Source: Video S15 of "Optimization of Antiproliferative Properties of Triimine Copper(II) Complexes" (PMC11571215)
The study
The authors make copper(II) complexes with terpyridine-like ligands and test them on human tumour cell lines grown flat (2D) and in 3D culture, and on normal fibroblasts. HCT116-DoxR is a doxorubicin-resistant line derived from HCT116 human colorectal carcinoma cells.

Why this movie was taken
It documents the culture period before the 3D drug tests. HCT116-DoxR cells were seeded at 5 × 10⁴ cells/mL in U-bottom, super-low-attachment 96-well plates at 37 °C and 5% CO2. Complexes were added only on day 6 in the protocol, so this film appears to show cells without them. Single panel, greyscale, apparently transmitted light; no fluorescent marker is visible or described for this movie. The printed clock runs from 0 d 0 h to 5 d 21 h; the interval is not stated (about 30 min if the distinct frames are evenly spaced). Scale bar 200 µm. The microscope used for this film is not stated.

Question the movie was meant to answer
How do the seeded cells arrange themselves over about six days in a low-attachment well, and with what timing?

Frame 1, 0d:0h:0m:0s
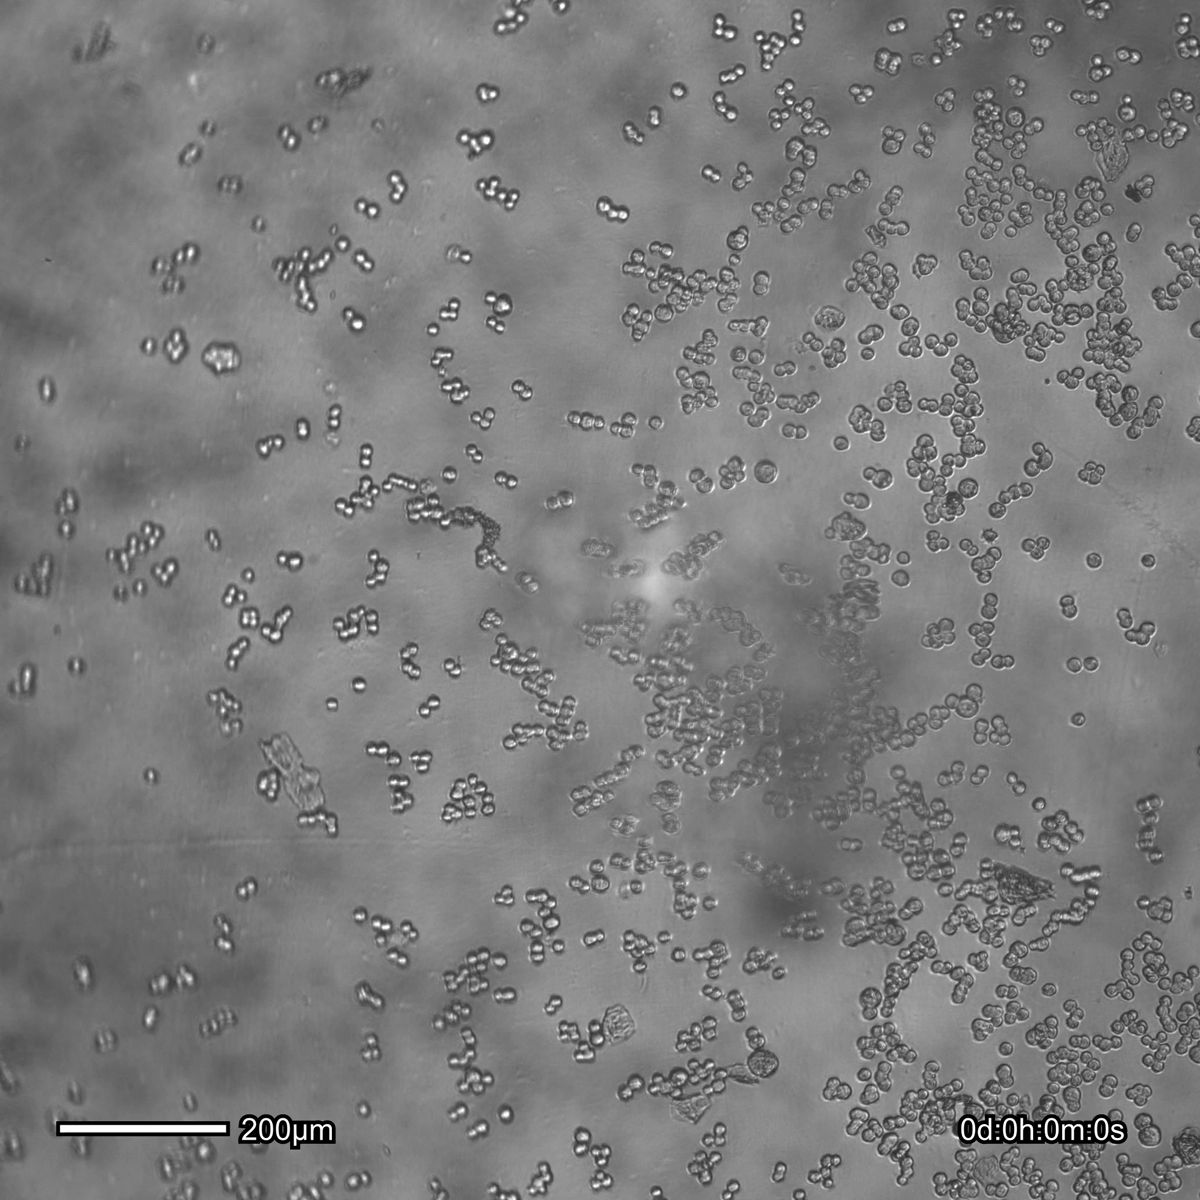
These are HCT116-DoxR colorectal carcinoma cells just after seeding, rounded up because the ultra-low-attachment surface gives their integrins almost nothing to grip. Nearly every cell is a sphere roughly 15 to 20 µm across, with no spread edges or protrusions resolved. A few granular bodies reach 30 µm or more, possibly pre-mitotic or polyploid cells, or damaged ones.

In such wells, gravity and the curved floor generally bring cells together; cadherins then reinforce early contacts, their catenins link to actin, and actomyosin tension can pull a loose aggregate into a compact spheroid. Parental HCT116 cells express E-cadherin, but one study found their spheroids tolerate its knockdown and depend on P-cadherin instead (PMC5773514). They also carry one mutant β-catenin allele (PMC6895046). How firmly this resistant derivative compacts is what the film can show. Cells deprived of matrix may also die by anoikis, so contact with neighbours may support survival.

For now the population is still arriving and not organised. Cells lie as singles, doublets, short chains and open patches, denser on one side, and blurred shadows suggest that more are suspended above the floor. Each cell keeps its own round outline, so these contacts look like touching or early adhesion, not compaction; some groups may be remnants of incomplete dissociation. The film, apparently without drug, will test whether and when they merge into one tissue-like mass.

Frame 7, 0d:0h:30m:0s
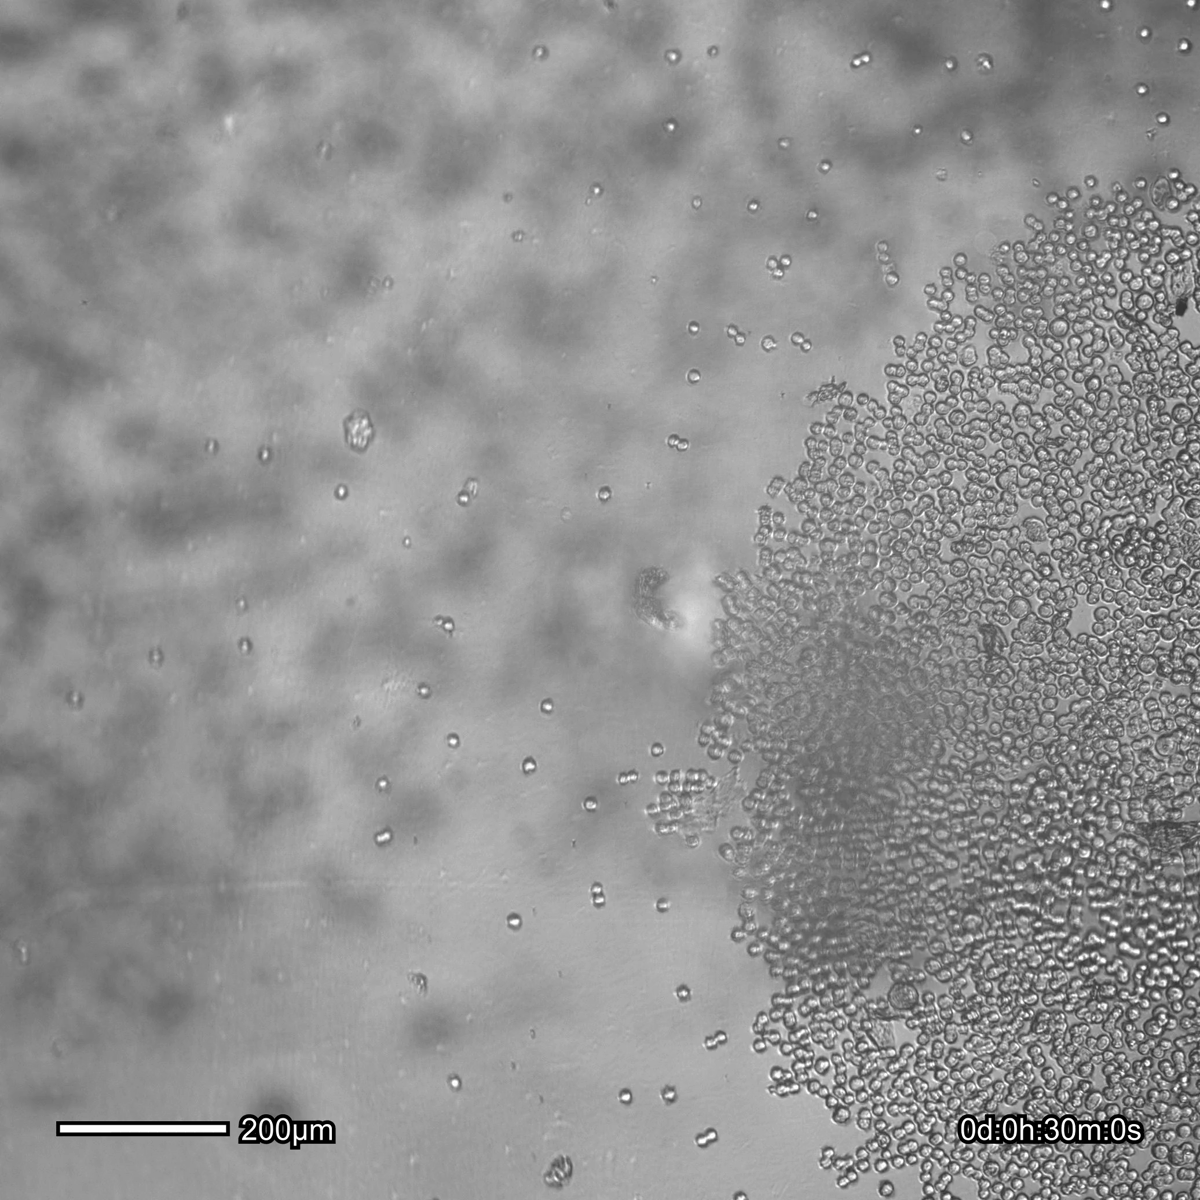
The HCT116-DoxR cells have been gathered into one crowded, nearly single-layered sheet within half an hour, most likely by gravity drawing them down the non-adhesive curved floor, with fluid currents or plate movement perhaps helping. The earlier half of the field has almost emptied, while the sheet holds far more cells than were in view before, so others must have come from suspension or beyond the field. Fixed marks on the well barely shift, so this is not mainly a change of view.

Many cells would have had to travel hundreds of micrometres, far too fast for crawling by rounded cells with little traction.

The sheet has a broad curved edge, but its cells remain separate spheres with small gaps between them, and single cells and doublets still lie outside. This is crowding before compaction: it multiplies the contacts where cadherins could engage, but tissue-like cohesion is not yet visible.

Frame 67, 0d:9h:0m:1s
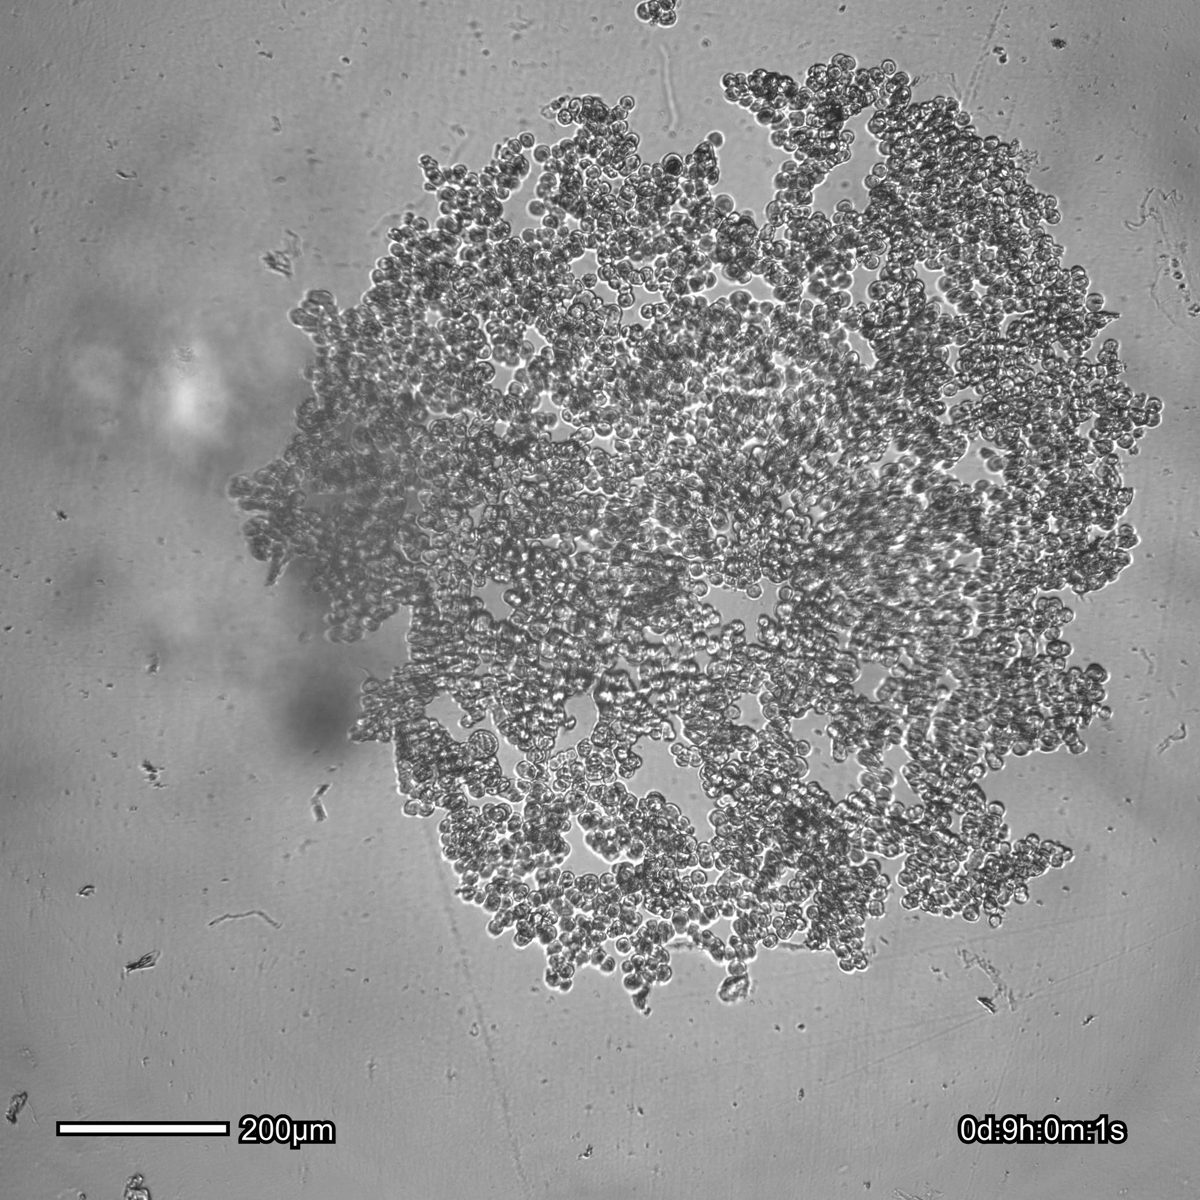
The HCT116-DoxR cells have stopped collecting and begun pulling on one another, turning a loose sheet into a cohesive but perforated network. By 1 h, the stray cells had largely joined an even, round disc about 1.25 mm across; its apparent displacements are changes of view, not migration. From about 4 h, small gaps opened, then widened and merged by 9 h, while neighbouring cells drew into darker, probably multilayered clumps and cords and the rim became ragged. One small group was left outside the upper rim at about 5.5 h.

The disc was shrinking throughout, at about 0.02 mm per hour, to 1.20 mm at 4 h and 1.09 mm at 9 h, which takes away about a quarter of its footprint. Neighbours probably strengthen cadherin contacts and contract through actomyosin, so the whole sheet is drawn inward while local clustering runs still faster and tears the weakest places. Adhesive rearrangement without much contractility could look similar; cell death alone would not explain the denser clumps beside the holes.

Most cells remain distinct round bodies, so this is aggregation, not yet a compact spheroid.

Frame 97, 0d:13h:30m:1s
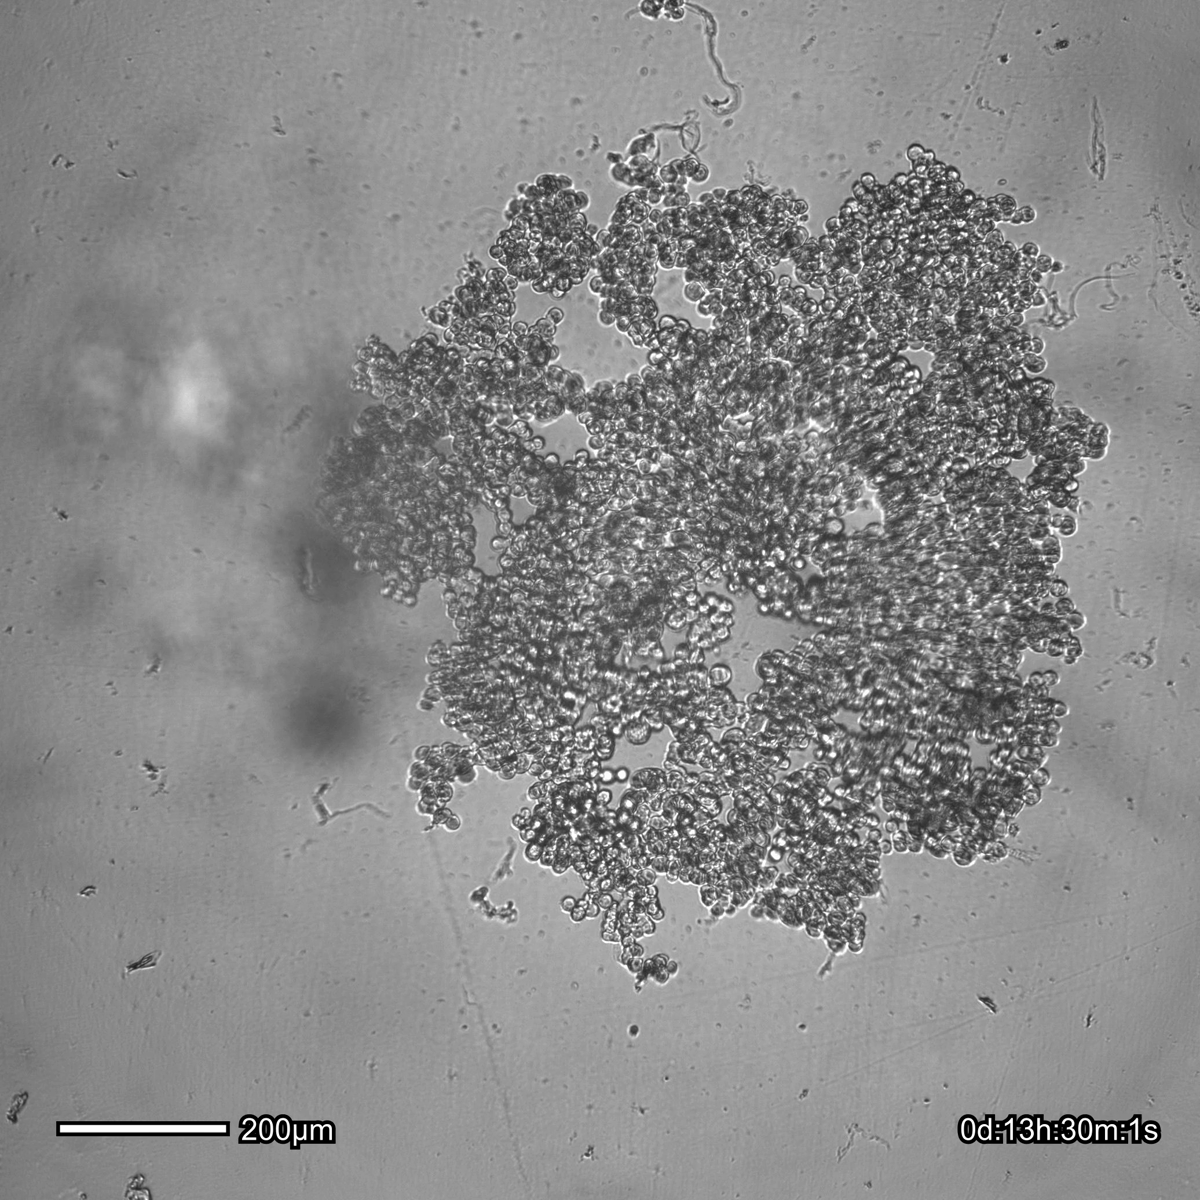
The HCT116-DoxR network is now pulling inward faster as a whole, so contacts can carry tension across much of the sheet. Over 4.5 h, the aggregate narrows fairly steadily from about 1.08 to 0.94 mm, losing almost a quarter of its footprint, and its rim draws in from all sides while marks on the well stay put. Many small gaps close as cell groups merge into broader lobes, though a few larger holes persist or reshape near the centre and one edge.

Strengthening cadherin contacts coupled to actomyosin would probably explain this, with gravity on the curved floor perhaps helping. Cell loss is a poor explanation because rim clumps move inward largely intact. Cohesion remains uneven: one cluster lags behind the lower-left rim as a trailing arm, but a narrow bridge of cells still ties it to the sheet. The group stranded beyond the upper rim has no such bridge and stays where it was.

Individual cells remain rounded and distinguishable, so the sheet is contracting without yet being sealed into a smooth, compact spheroid.

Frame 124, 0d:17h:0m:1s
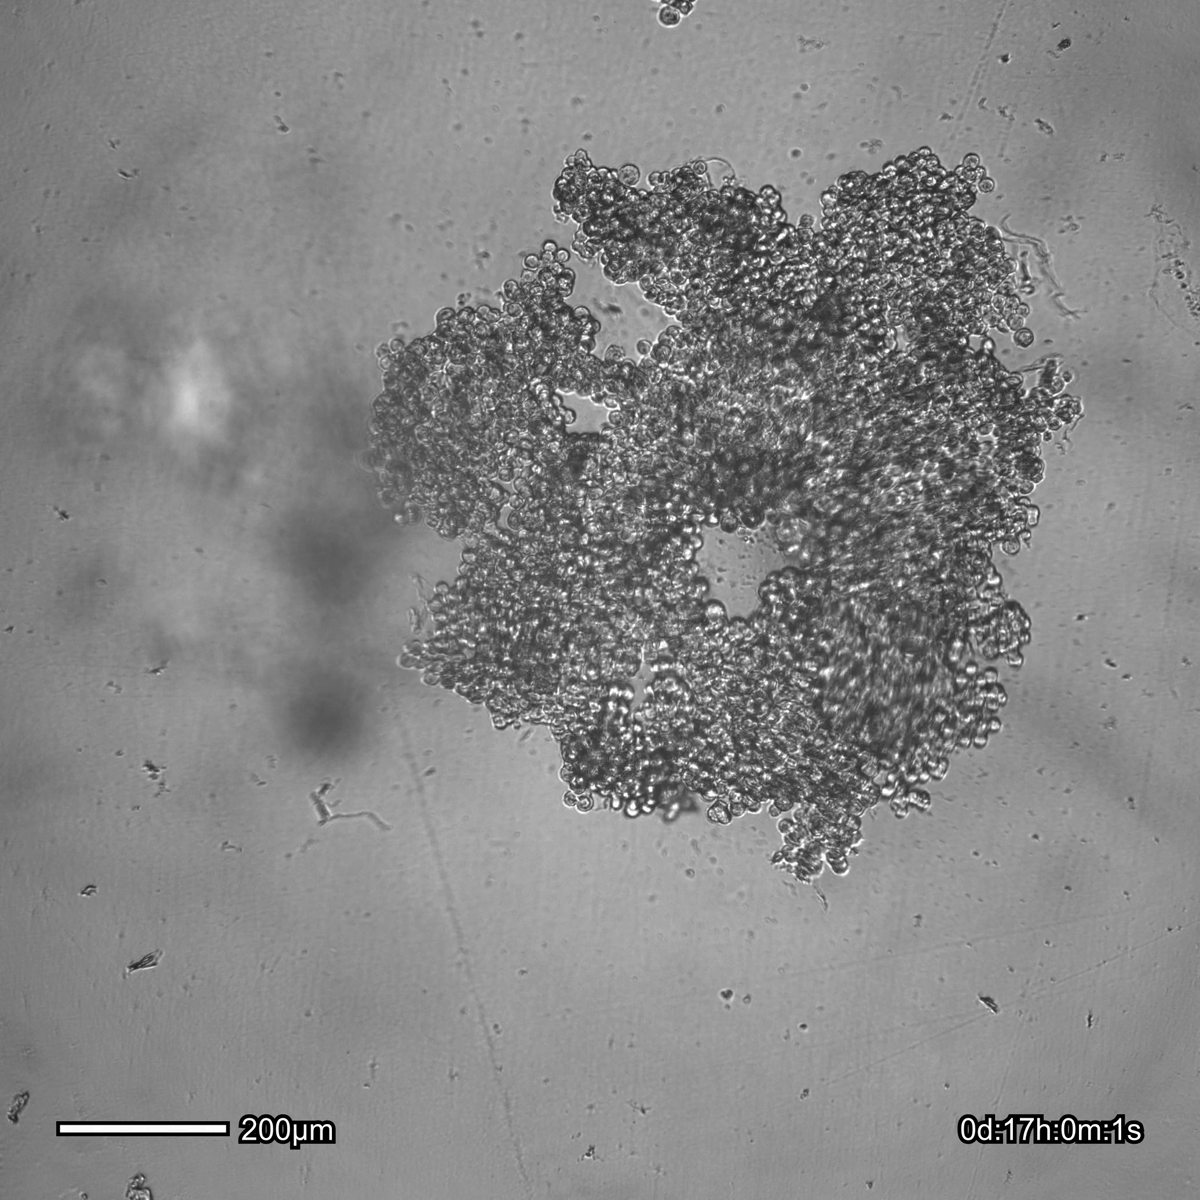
The HCT116-DoxR aggregate is still contracting at much the same pace, about 0.03 mm of width per hour. Its mean width falls steadily from about 0.94 to 0.84 mm, a further fifth of its footprint, so the tissue keeps pulling inward while it also rearranges internally. Near the centre one hole closes by about 16.5 h and a lower one shrinks to a slit, while the main ragged gap becomes a roughly round opening about 100 µm across. That rounding suggests tension along its edge, from cell-cell adhesion with cortical actomyosin, though it does not show which dominates.

Cells beside this opening form a denser, darker mass, probably by stacking into more layers. Streaking in the aggregate may come from focus or the curved well, so it is not evidence of cell elongation.

Projecting rim clusters are drawn inward, including the lower-left arm, so its narrow bridge carried tension rather than breaking. A gap between two upper lobes now reaches the outside, so cohesion is still uneven. A few cells remain stranded beyond the rim. Individual round cells persist, and this is still a lobed sheet rather than a sealed spheroid.

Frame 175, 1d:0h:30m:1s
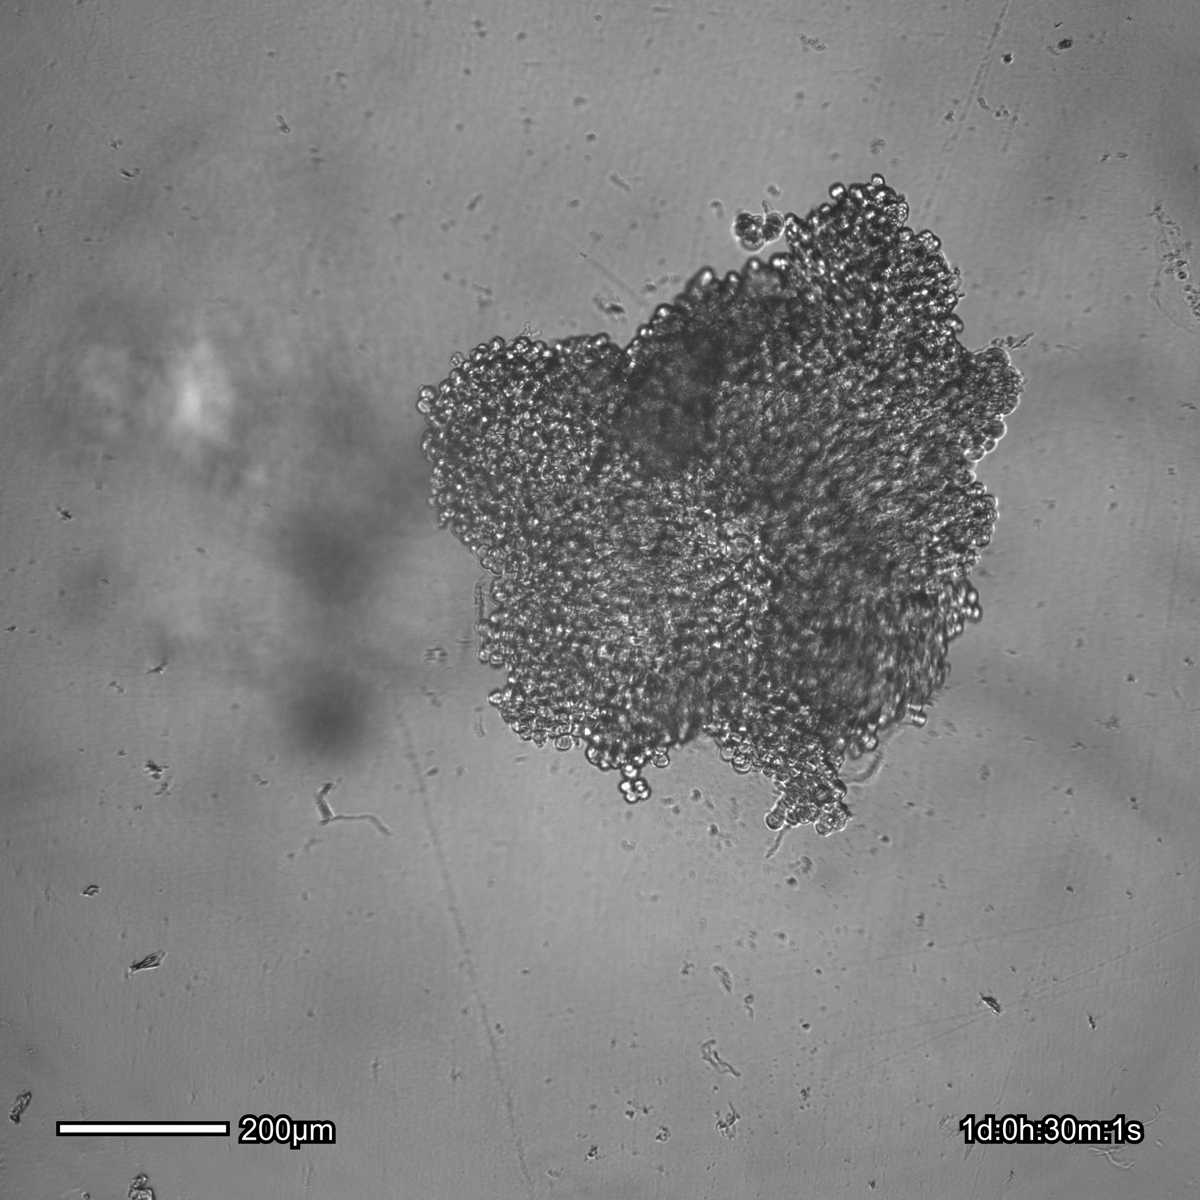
The HCT116-DoxR aggregate is sealing its holes and has begun to thicken, changing from a perforated sheet into a continuous but still lobed mass. The open cleft noted at 17 h is bridged by about 18.5 h as the two upper lobes meet, and its enclosed gap fills by 20.5 h. The central opening shrinks more gradually, remaining as a pinhole at 22 h and closing by about 23 h.

The upper rim blurs out of the sheet's focal plane from about 19.5 h, then draws inward between 20.5 and 22 h and becomes a dense, dark pad in which single cells are hard to resolve. It has therefore probably lifted and folded onto the sheet, since stacked cells scatter more light; local tightening of contacts could add to this.

Mean width falls from about 0.84 to 0.71 mm, mostly before 20.5 h, a loss of 30% of the footprint. Adhesion with actomyosin tension remains the likely driver, though gravity could help the rim fold. A small cluster lies outside the retreating rim from 22 h, and rounded cells elsewhere show compaction is still regional.

